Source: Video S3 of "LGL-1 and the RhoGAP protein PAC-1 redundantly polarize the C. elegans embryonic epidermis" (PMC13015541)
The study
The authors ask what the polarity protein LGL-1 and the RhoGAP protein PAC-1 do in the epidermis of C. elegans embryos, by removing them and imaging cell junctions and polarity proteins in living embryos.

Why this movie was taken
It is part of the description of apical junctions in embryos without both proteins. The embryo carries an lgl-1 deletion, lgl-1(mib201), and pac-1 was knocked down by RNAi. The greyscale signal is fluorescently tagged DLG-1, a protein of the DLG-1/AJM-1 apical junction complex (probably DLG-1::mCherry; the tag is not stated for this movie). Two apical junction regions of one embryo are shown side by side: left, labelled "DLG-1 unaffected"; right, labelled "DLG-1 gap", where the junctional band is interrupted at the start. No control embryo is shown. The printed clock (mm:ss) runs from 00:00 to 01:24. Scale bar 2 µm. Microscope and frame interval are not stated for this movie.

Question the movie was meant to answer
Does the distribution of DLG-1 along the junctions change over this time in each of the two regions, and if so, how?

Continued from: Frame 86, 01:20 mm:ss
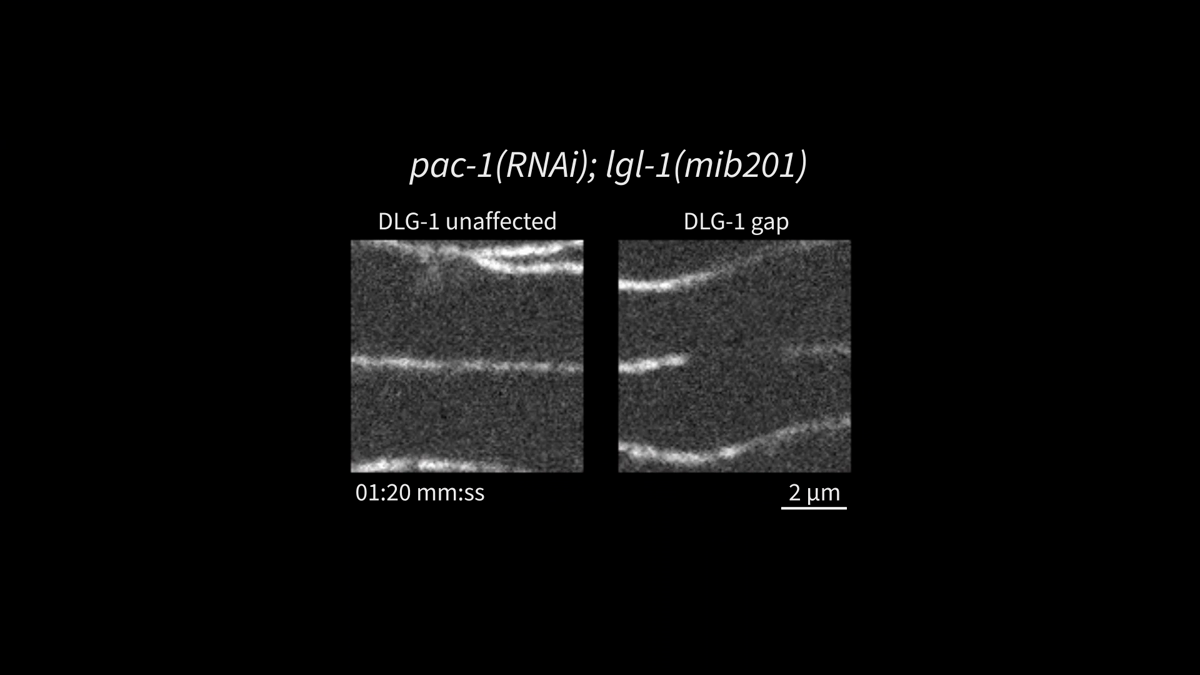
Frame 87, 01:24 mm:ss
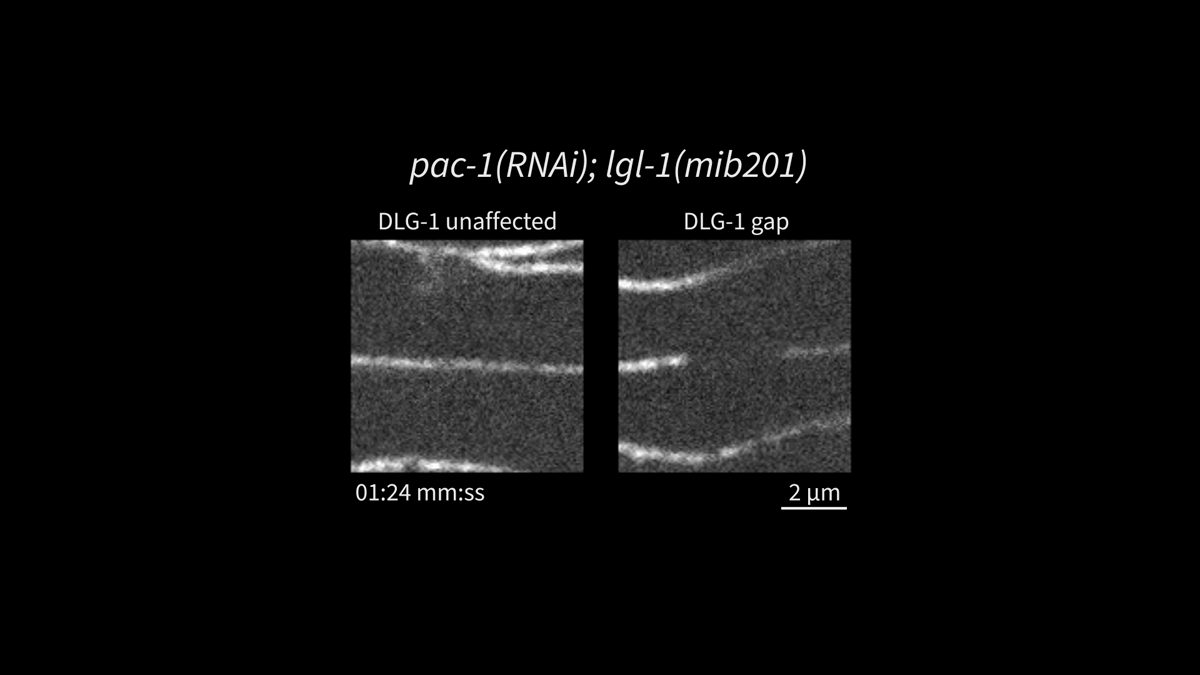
The broken border ends the movie with its DLG-1 gap still open. At 01:24 the gap reads about 2.9 µm, much as at 01:20 and since about 00:55, and neither end has moved in these last seconds. Against the initial 2.4 µm the gap is wider by about 0.5 µm, shared by both ends. Faintness cannot account for it, because the stronger segment ends about as bright along its body as it began, yet its tip lies about a quarter of a micrometre farther back.

The unaffected border stays joined. Its denser stretch and the shallow dip beyond it remain, while other dips shift, and the spur above keeps about the same total signal but looks more diffuse.

Over 84 seconds, then, neither region changes its basic DLG-1 pattern, one belt unbroken and one interrupted, but the interruption widens modestly. Anchoring in the scaffold or exclusion from the gap, probably by misplaced apical activity, both fit the failure to refill. Local pulling, or loss of DLG-1 at the ends, could explain the widening. How the gap arose, and whether cells still adhere across it, remains unseen here.

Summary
*C. elegans* epidermal cells are joined by apical junction belts, in which DLG-1 and AJM-1 form a scaffold just basal to the cadherin adhesions (PMC8570498). In other work, apical PAR-6, PKC-3 and active CDC-42 help position this belt, opposed by LGL-1, while PAC-1 inactivates CDC-42 at contacts. Losing PAR-6 or PKC-3 also fragments DLG-1 (PMC7755398), so the balance matters in both directions. Without LGL-1 and with PAC-1 depleted, apical activity probably invades junctional territory.

Here one border lacked a DLG-1 stretch of about 2.4 µm at 00:00, while another stayed unbroken. The gap never refilled and widened in steps: about 2.55 µm from 00:16 to 00:38, 2.8 µm by 00:43, and 2.9 to 3.0 µm from about 00:50 to 01:24. The stronger end drew back about 0.25 µm, mostly by 00:20; the weaker end drew back about 0.25 µm, mostly between 00:38 and 00:55. A thin bend in a neighbouring junction kept roughly 40 % of the adjacent DLG-1 signal throughout and never opened. DLG-1 is probably anchored in its scaffold or excluded from the gap.

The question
In the unaffected region, DLG-1 distribution does not change overall: the central border is continuous from 00:00 to 01:24 with steady mean signal, one denser stretch that lasts from about 00:17, and dips that come and go. In the gap region, the interruption persists, never closes, and widens by about 0.5 µm, a fifth of its length. The stronger end's early retreat coincides partly with a small jump seen in both regions at 00:16, so focus may contribute there. The weaker end's later retreat has no such counterpart, and the segment behind it was not fading when it began. The movie shows clearly that both patterns persist for 84 seconds and that the gap does not refill; the modest widening is measurable, but its cause, loss of DLG-1 or displacement of the segments, is open. It does not show how the gap formed or its longer fate, and has no control. In the companion movie of HMR-1 and DLG-1, the control embryo's belts look unbroken, so gaps are not the normal state.

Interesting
The cells may still be held together across the gap. The two ends stay roughly aligned, and averaging many frames brings out a DLG-1 trace along the line joining them, roughly a tenth of the weaker segment's signal. In the companion movie, an embryo of the same genotype has HMR-1 (cadherin) running on along borders where DLG-1 is missing. Confidence is moderate, because this border's own cadherin is unlabelled; imaging HMR-1 with DLG-1 here, then laser-cutting inside the gap, would test adhesion and tension.

The gap may widen partly because the tissue is pulled. The weaker segment's graininess shifts outward with its edge by 0.2 to 0.3 µm, and on the bend-side neighbouring junction a bright DLG-1 site slides about 0.5 µm away from a compact spot that stays in place. The timings differ, so confidence is low to moderate; tracking membrane and cadherin marks beside DLG-1 would separate stretching from loss.

In the unaffected region, a diffuse DLG-1 patch beside the upper junction is faint from the first seconds, brighter from 00:16, and about twice its early strength by the end. DLG-1 may be leaving the belt, or membrane may be folding or tilting into focus. Confidence is high that the signal is real, low in its cause; z-stacks with a membrane marker would distinguish these.

